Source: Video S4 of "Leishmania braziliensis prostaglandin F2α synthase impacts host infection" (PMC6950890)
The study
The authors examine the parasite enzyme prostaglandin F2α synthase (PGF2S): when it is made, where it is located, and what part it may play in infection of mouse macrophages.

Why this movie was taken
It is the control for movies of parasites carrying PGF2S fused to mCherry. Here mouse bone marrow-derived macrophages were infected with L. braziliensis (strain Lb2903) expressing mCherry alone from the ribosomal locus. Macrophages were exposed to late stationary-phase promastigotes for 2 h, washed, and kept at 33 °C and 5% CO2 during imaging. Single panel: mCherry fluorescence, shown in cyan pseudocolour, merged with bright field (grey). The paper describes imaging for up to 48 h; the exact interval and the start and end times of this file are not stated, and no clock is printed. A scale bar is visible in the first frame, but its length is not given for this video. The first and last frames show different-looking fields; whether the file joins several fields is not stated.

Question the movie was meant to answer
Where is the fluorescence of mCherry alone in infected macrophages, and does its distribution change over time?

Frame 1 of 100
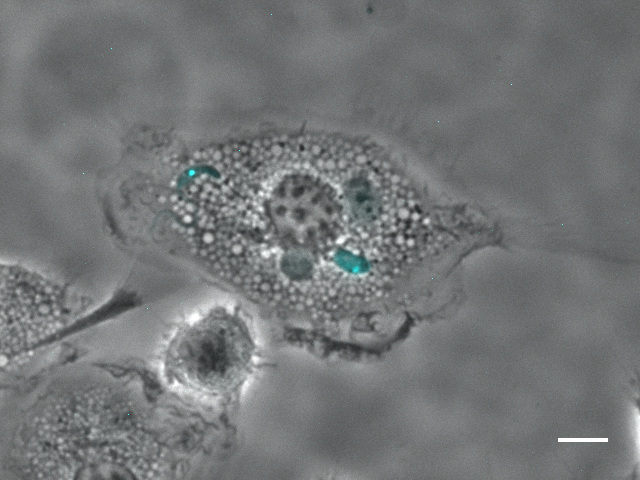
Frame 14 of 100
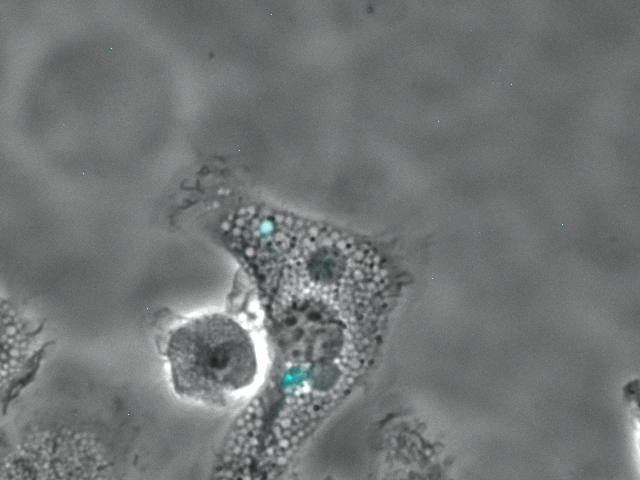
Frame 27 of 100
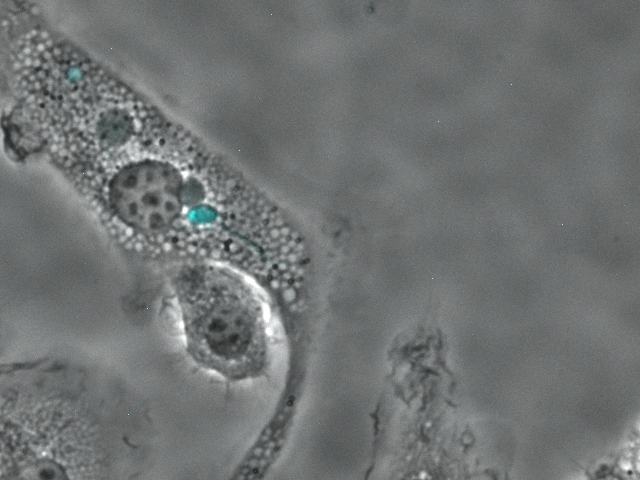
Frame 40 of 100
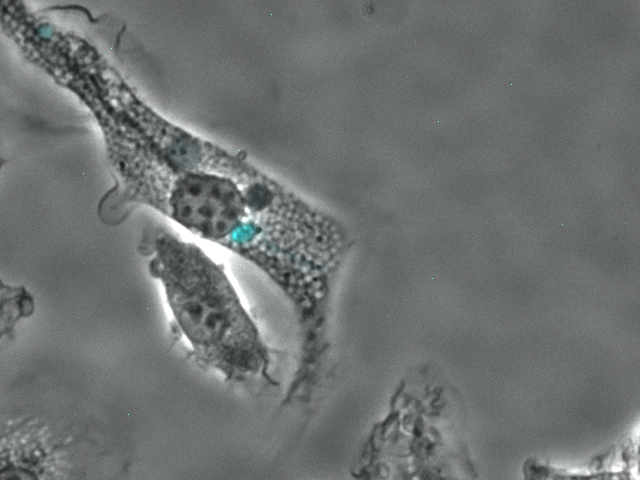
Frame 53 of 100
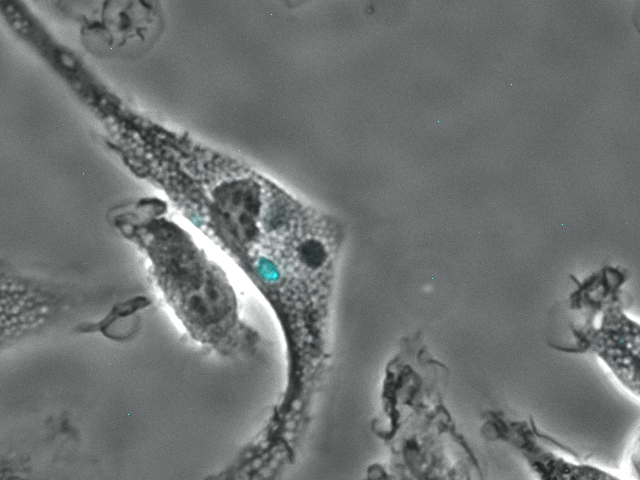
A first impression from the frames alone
Flagellar beading and mCherry loss come before the body collapses in one of two parasites sharing a host. Seen: the crescent loses its bright spot, its flagellum breaks into puncta (from about 6), the body pales (9) and then condenses into a compact refractile spot (12-14). The other parasite in the same host keeps its flagellum and signal for tens of frames. Inference: the sequence suggests damage that shows first in the flagellum and lets cytosolic mCherry escape or be degraded before the body condenses. Because both parasites share one host, the difference must lie in the vacuole, the parasite's fitness or its time of entry. Death is likely but not shown.

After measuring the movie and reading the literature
Parasite's bright spot empties before it collapses
In one macrophage, one of two Leishmania parasites lost a bright internal spot in a single frame while its body brightened, and over the next three hours or so it paled and shrank to a fading dot, while its neighbour kept its signal for many more hours.

What this movie cannot test comes first: there is no viability dye, organelle marker or z-stack, so death, the identity of the bright spot and cause are inferred. The main sequence rests on one parasite.

Two Leishmania share a macrophage: a crescent with a brilliant spot and long flagellum, and a plump oval by the nucleus. Video S3 gives the same field in fluorescence only. Frames are about 18 minutes apart (inferred).

The crescent does collapse. From frame 4 to 14 it loses 43% of its mCherry, its neighbour 12%; it bulges, rounds up and becomes a dot that fades to frame 74 without dividing. Death and digestion fit best, and are ordinary here: most control parasites are gone by 24 h.

The first change is not in the flagellum. Between frames 4 and 5 the spot empties while the body gains about 2600 units, roughly nine times the largest earlier step, with flagellum signal normal, the neighbour nearly steady and bright field unchanged. The body gain is about 65% of the measured spot loss, but the spot is close to display maximum, so this is no strict balance. At frame 6 the first punctum appears, off the flagellum line, and mCherry starts to fall. Bright-field clearing at that frame is equal in the neighbour; parasite-specific clearing is evident from about frame 9. So puncta do precede paling and rounding, as the first reader saw, but follow the spot and do not precede mCherry loss.

Other parasites give mixed support. The order, spot loss then breakup, holds in 2 of 3 measured parasites: the crescent and one in S1, which kept a smooth-looking flagellum for about eight frames after spot loss. A body gain the spot could explain is seen in 1 of 4: in the S1 repeat the gain is too large, in a second S1 parasite absent, and the neighbour here later fades throughout. Whether beading predicts collapse is untested.

A compartment emptying into the cytosol suggests the parasite lysosome, but Leishmania lysosomes are often tubular. Reporter decline during differentiation remains a rival. Digestion or survival after uptake was filmed long ago (review); what remains new is the order of steps in one parasite. The paper shows crescent and dot in Fig. 5b without comment. That the difference must lie in vacuole, fitness or entry time is untested. Lysosome marker plus membrane dye, scored per parasite, would decide it.

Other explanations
1. Flagellum fails first (first reader's inference). FOR: puncta (6-9) do precede rounding and the parasite-specific body clearing; flagellum signal is low from frame 6. AGAINST: the spot empties at frame 5 with flagellum signal normal (about 1330); first punctum lies off the flagellum; S1 lower keeps a smooth-looking flagellum about 8 frames after spot loss. About 12%.
2. Rounding into an amastigote while the rDNA reporter declines. FOR: rDNA-GFP falls strongly in amastigotes (PMC6908629); Fig. 5b shows the dot without calling it dead; no viability dye. AGAINST: detached puncta, 43% signal loss in about 3 h, dot shrinks and fades without dividing. About 12%.
3. Focus. FOR: one plane; a shared bright-field step at 5 to 6. AGAINST: no shared step at 4 to 5; neighbour mCherry stable; body signal rises as spot falls. About 5% for the sequence, higher for single beads.
4. Spot expelled and seen as the frame-6 punctum. FOR: punctum one frame after spot loss. AGAINST: about 900 of about 4000 units; body brightens at once. About 10%.
5. Bleaching: -12% in neighbour against -43%. Under 2%.

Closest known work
Nearest opened: PMC4022312 (passages), a review citing phase-contrast films by Pulvertaft and Hoyle in which, after uptake, the vacuole around a promastigote may be digested and disappear or survive. Same: unequal fates filmed live. Differs: L. donovani, no reporter, no order of internal events. Left as new: spot emptying before collapse, in one parasite.
PMC7002101 (passages opened): Leishmania lysosome is a long tubule or anterior vesicles through the cell cycle. Candidate organelle; no death, and the tubular form fits one round spot poorly.
PMC6908629 (passages opened): rDNA-GFP declines in live L. braziliensis amastigotes. Same species and reporter locus; no collapse.
PMC4524717 (passages opened): promastigote viability in artificial vacuoles; no death sequence.
PMC5349101 (not opened; search abstract): LeuLeu-OMe disrupts the T. brucei lysosome and kills. Closest mechanism; drug-induced, free-living.
PMC2684641 (not opened; search abstract): apoptotic and viable metacyclics cooperate in infection; parasite fitness could explain unequal fate.

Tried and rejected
Measurements against my reading: neighbour bright field rises as much as the crescent's at frame 6, so early phase loss is withdrawn. Flagellum signal drops to 196 at frame 6. S1 lower: total +2540 exceeds spot loss 806; total had been 16.3k at frame 3 and 11.4k at 7; a bright peak returns at 16 and 19-20 (excess 1047-1559), so only the order is counted, not transfer. S1 left: excess 3810 to 1338, back to 2651, no body gain; its flagellum looks faint in 16-21. Neighbour fades without body gain.
Withdrawn: that beading fails as a predictor because of the neighbour. Its puncta at 30-42 lie mostly beside the flagellum and are not clear beading.
Host haze in S1 rises steadily from frame 1 (1.40 to 1.71 by frame 8, 2.36 at 30), is not time-locked to breakup and includes scattered light, so it says nothing firm about leakage or secretion.
Rejected: bleaching, focus for the spot step, spot expelled whole. Seven searches found no filmed sequence of this kind, limited to titles and abstracts of open papers.

